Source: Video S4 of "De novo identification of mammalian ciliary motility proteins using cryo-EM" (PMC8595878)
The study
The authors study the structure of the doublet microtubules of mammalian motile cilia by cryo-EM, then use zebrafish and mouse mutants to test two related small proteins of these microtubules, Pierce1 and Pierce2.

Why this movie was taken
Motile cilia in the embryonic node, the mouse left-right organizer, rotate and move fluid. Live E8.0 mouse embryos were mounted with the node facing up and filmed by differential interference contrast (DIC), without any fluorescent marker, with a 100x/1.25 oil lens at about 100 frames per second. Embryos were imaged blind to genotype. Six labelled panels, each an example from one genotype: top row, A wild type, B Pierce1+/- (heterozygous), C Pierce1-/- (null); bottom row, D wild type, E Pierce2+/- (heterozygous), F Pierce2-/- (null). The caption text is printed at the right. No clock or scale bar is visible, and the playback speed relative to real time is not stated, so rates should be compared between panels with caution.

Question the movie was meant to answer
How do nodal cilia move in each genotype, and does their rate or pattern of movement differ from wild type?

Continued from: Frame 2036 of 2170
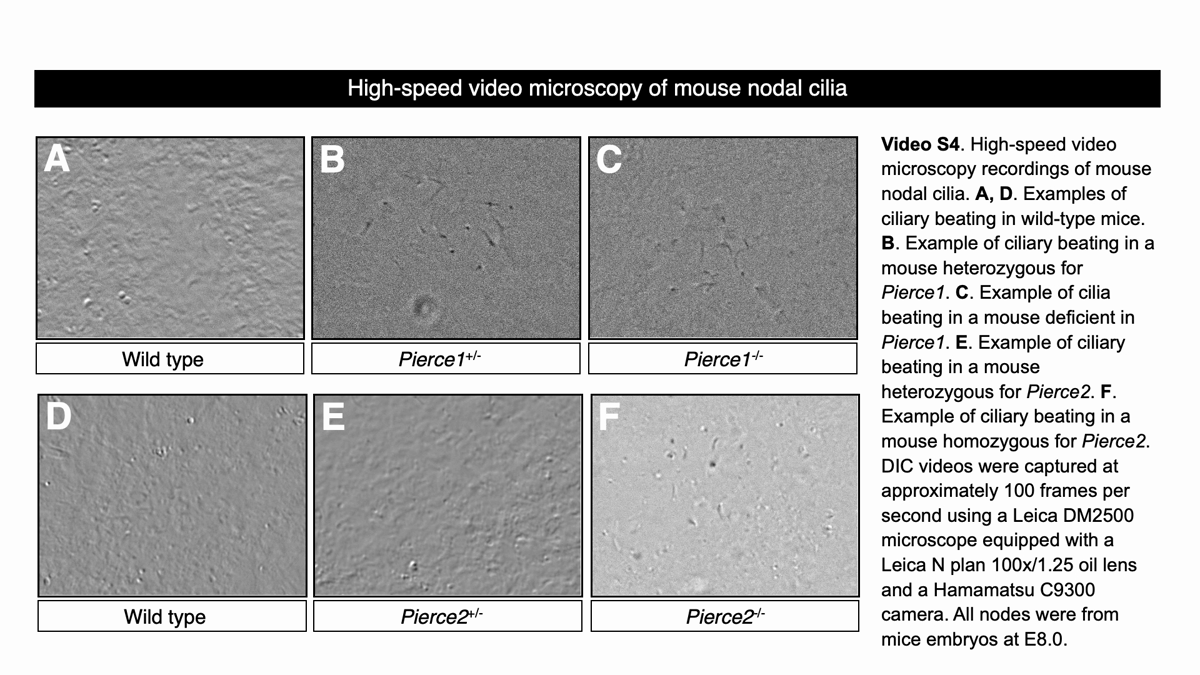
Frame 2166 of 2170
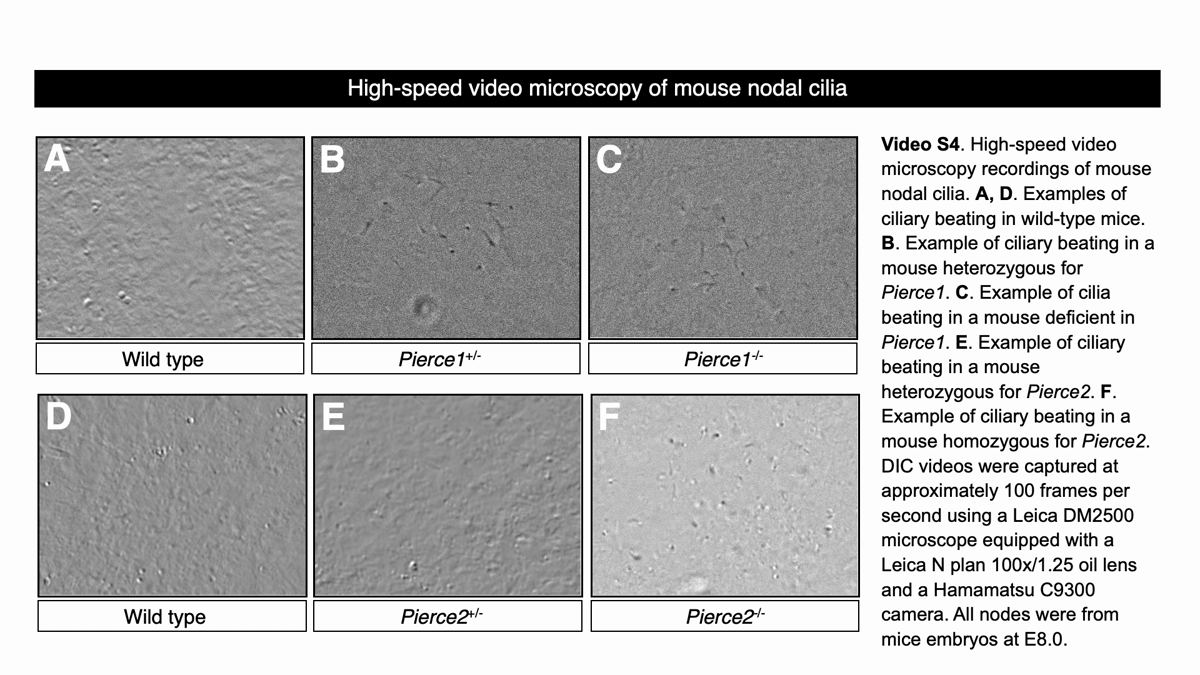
Pierce2-/- cilia are still rotating as the movie ends, each site returning to postures it held before, so dynein-driven bending continues without this protein. The upper cilium passes from a curved filament to a dark dot and to rods, then returns to a dot twice more. Its lower neighbour is often a dot when the upper one is rod-like, but this opposition comes from sparse views of unequal cycles: the upper cilium turns about 10 times per second and the lower one 13 to 14, if exposures are 10 ms apart, and their phases drift apart. Most curved filaments to their left sweep with their own rhythm, while the single pale one stays in place and only changes contrast.

Second wild-type cilia continue at about 12 to 14 turns per second and Pierce2+/- cilia also still swing, though relief masks both. The upper row remains held.

The movie supports rotation without either protein alone, in the same clockwise sense as wild type on screen. Rate and sense look unaffected without Pierce2, whereas the Pierce1 null turned slowly. It does not establish normal flow, cone width or the fraction of motile cilia.

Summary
Each pit cell of the mouse node usually bears one motile cilium. In other work, dyneins slide its doublet microtubules, and the tilted cilium's rotation drives the leftward flow that sets left-right asymmetry. In the same study's structure, Pierce1 and Pierce2 link the proteins inside the doublets to the docking complex of the outer dynein arms. Cilia rotate in all six nodes, sweeping from dots to curved filaments around fixed bases, and mostly clockwise as displayed. At the stated 100 exposures per second, Pierce1-/- cilia turn about 3 to 4 times per second, against typically 4 to 7 in Pierce1+/- and 6 to 10 in the first wild type. In the lower row, second wild-type, Pierce2+/- and Pierce2-/- cilia mostly turn at 10 to 17 per second. The whole upper row becomes a held image near frame 1297, which is not ciliary arrest. Surface relief fades and returns because drifting nodes are shown against a subtracted background, not because cilia change. Dynein-driven rotation therefore continues without either protein alone, but is slow without Pierce1 in this example.

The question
The movie answers much of this. No genotype shows gross arrest, and the rotary pattern and its sense on screen are shared by all six. The Pierce1 null turns at less than half the rate of its wild-type companion, and Pierce1+/- lies between them. The Pierce2 null overlaps its wild-type and heterozygous companions. Rates should be compared within a row, because the two wild types differ (medians of about 8 and 14 per second), perhaps through temperature, stage or the actual camera speed. Each genotype is one embryo, field shaking hides cilia near the shake frequency, and motionless cilia were largely subtracted from the picture. Flow and the fraction of motile cilia therefore remain unknown.

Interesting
First, slow rotation in Pierce1-/- but not Pierce2-/- suggests that nodal cilia rely more on Pierce1. Loss of Pierce1 randomises laterality in other work (PMC4917697), and in the study's zebrafish video, cilia of Kupffer's vesicle almost stop only when both genes are lost and are rescued by either. Confidence in the slow rate is high, and in its genetic cause moderate to low. Rates from many littermates at one temperature, with bead tracking of flow, would test this.

Second, two neighbouring Pierce2-/- cilia turn at about 9 to 10 and 13 to 14 per second with no fixed phase. Flow coupling between them is therefore too weak to lock them. Confidence is moderate. Raising the viscosity of the medium, which also slows beating, and tracking both phases would show whether coupling can appear.

Third, one pale curved filament in Pierce2-/- keeps its place and angle throughout while its contrast flickers. It is probably an immotile cilium or a non-ciliary structure; similar static filaments elsewhere may have been subtracted. Confidence in its identity is very low. A live ciliary reporter and the unsubtracted recordings would decide.

